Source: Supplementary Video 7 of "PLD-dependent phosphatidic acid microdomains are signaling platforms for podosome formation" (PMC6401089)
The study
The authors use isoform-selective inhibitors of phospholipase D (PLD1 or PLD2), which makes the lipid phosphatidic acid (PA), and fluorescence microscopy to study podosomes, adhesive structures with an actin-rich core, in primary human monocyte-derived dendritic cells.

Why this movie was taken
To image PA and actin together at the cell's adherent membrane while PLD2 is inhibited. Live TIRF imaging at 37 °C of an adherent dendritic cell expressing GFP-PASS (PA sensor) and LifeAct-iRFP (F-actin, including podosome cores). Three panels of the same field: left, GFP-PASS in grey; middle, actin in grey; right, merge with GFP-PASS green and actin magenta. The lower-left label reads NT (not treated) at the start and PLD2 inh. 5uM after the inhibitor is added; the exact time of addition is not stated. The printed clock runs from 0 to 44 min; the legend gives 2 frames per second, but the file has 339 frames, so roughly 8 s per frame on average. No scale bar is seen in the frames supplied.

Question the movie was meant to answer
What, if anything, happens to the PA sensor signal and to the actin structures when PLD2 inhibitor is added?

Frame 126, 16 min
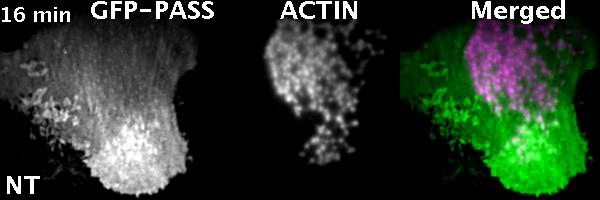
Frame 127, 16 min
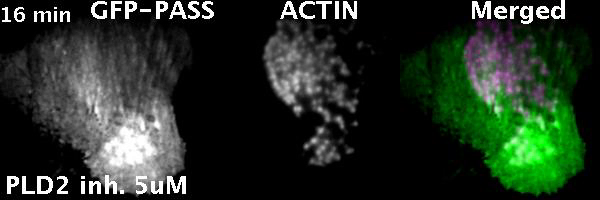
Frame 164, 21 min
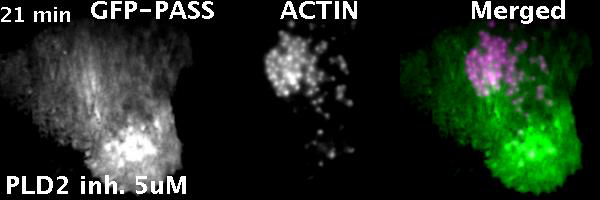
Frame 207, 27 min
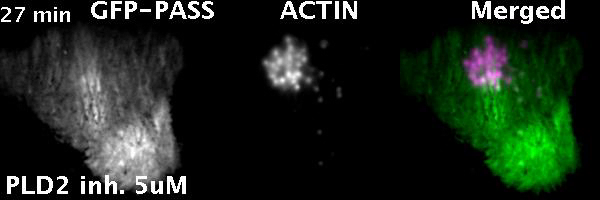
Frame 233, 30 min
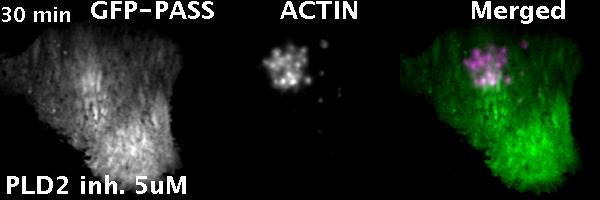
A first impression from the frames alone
Surviving cores brighten and become more discrete while their neighbours vanish. Seen: from about 19 to 25 min the remaining cores become brighter and more sharply separated, with a very bright inner group, while peripheral and PA-rich cores fade in the same frames. A uniform focus gain would not dim one set as it brightens another, though it could add to the rise. Inference: cores may compete for a limited pool of actin, Arp2/3 or WASP, so loss of many feeds the few, a coarsening process. Failed turnover, with cores still growing but not splitting, is an alternative.

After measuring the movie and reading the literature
Last podosomes brighten briefly; competition not shown
In one immune cell given a PLD2 blocker, about half of the last surviving adhesion dots became modestly brighter for a few minutes while others vanished, but much of this is recovery from a dip when the drug was added, and it is not shown that survivors feed on actin from the lost ones.

The competition idea needs tests that this movie cannot supply: unclipped integrated intensity, a focus marker, a second reporter and local ablation. It also rests on one cell. That comes first.

Podosomes are actin-cored adhesions. In this dendritic cell most dissolve after the PLD2 inhibitor, and the first reader saw the rest brighten. In the pixels this is true of about half: 19 of 34 survivors rose more than 20% while 37 cores were lost. The window has no splice, and the same tracking gives no net change in untreated stretches, so it is not a selection effect.

It is smaller than it looks. At the 126/127 splice, where the label changes, the same cores fall to 0.81 of their untreated level; against untreated frames they peak at 1.10, with 10 of 26 up more than 20% and 7 of 26 down. The rise is regional: 14 of 28 cores in the upper patch against 3 of 28 elsewhere. Display clipping makes dim cores vanish and others look more discrete. The number of peaks within the patch is steady, and survivors later fade.

Is it competition? Evidence is mixed and mostly unfavourable. Loss outside is fastest when survivors are flat, yet growth follows loss by about 12 frames, r=0.71; this is one peak after another, with the lag chosen afterwards. Survivors near more loss gained less at 18-25 pixels, but at 40 pixels the position-corrected sign reverses, so the spatial test is inconclusive. Displayed actin is not conserved, though clipping prevents stoichiometry. A second cell given the same drug lost its cores together with no bright remnant. None of the three dissolution movies clearly repeats the event.

The PLD1-inhibitor movie is informative in another way. Its core contrast halves at its addition splice and recovers to 0.84-1.0 of untreated, in the 39-43 of 84 cores that could be followed. A dip with recovery at addition therefore occurs without wholesale dissolution, and probably forms part of the rise here. It cannot be all: the PA sensor dips only 6% in phase, and lower cores do not rise. Correlation between cores depended only weakly on distance, so I cannot claim a local actin wave either.

The source reports PASS loss and dissolution, and Fig S8 shows this cell at 0 and 32 min, either side of the event. The nearest work, PMC10202956, models actin exchange among podosomes that persist. What remains new is a modest, single-cell description with cause untested.

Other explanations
1) Competition for a shared pool (actin, Arp2/3, WASP): about 20%. The deciding tests (raw integrated intensity, Arp2/3 or WASP reporter, local ablation) cannot be run here. For: survivor growth follows loss outside with a lag of about 12 frames (about 95 s), r=0.71, against r=-0.04 at zero lag; this is essentially one loss peak and one growth peak, and lag was chosen after the fact. Within 40 px, position-corrected correlation of gain with loss is +0.52. Against: raw correlation of gain with nearby loss is negative (-0.40 to -0.62, n=34; -0.17 to -0.52, n=26), and position-corrected -0.50 and -0.59 at 18 and 25 px, -0.03 at 12 px. The sign depends on radius, so the spatial test is inconclusive. Displayed actin falls 519k to 347k by f190, not conserved, though clipping bars stoichiometry. V4, same drug: tracked cores fade together to about 0.35-0.5, 4-7 of 63 up >20% in that range.
2) Stalled turnover: about 12%. For: peak count in the patch is steady as it brightens. Against: V4. Splitting rates not measured; width test too coarse.
3) Focus or gain alone: about 13%. For: splice dips in V7 and V8, in-phase PASS dip. Against: upper cores rise as lower fall; PASS sharpness steady at 0.088-0.097.
4) Bleaching cannot make cores brighter.

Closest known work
Nearest opened: PMC10202956 (passages), a model in which disassembling podosome cores release G-actin that diffuses and speeds growth of others. Same: exchange of actin between cores in a cluster. Differs: oscillating, persisting clusters, no drug-driven loss. PMC5062568 (passages): neighbouring podosomes in human DCs have correlated LifeAct fluctuations, distant pairs do not; here the distance effect was weak, so the match is partial. PMC3557251 (passages): PLD1/PLD2-knockout macrophages; the source paper summarises this as fewer, larger podosomes without PLD1 and smaller ones without PLD2, static and opposite in direction for PLD2. PMC6586355 (search abstract only): reconstituted actin networks compete for a limited pool. Left as new: only the description of transient survivor brightening during PLD2-inhibitor dissolution, in one cell. Six searches found no such report.

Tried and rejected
Hidden splice or repeated frames within 127-206: none. Survivor selection: untreated stretches give about 1.0. My earlier claim that V8 proves brightening without loss was withdrawn: the 1.25-1.46 ratios use a post-splice trough as baseline, and cores tracked from before the splice reach at most 1.0. My earlier claim that timing and spatial tests refute competition was softened: loss is fastest when survivors are flat, but a lag of about 12 frames fits, and spatial correlation changes sign with radius. V9 peak counts caught inset edges and noise, and V1 top-15 values caught printed text, so neither was used beyond images and V1 tracked ratios (0.74-0.96). V4 late ratios include noise peaks, but the joint fade is plain in the images. Autocorrelation width was too coarse. Videos 2, 3, 6 not opened.

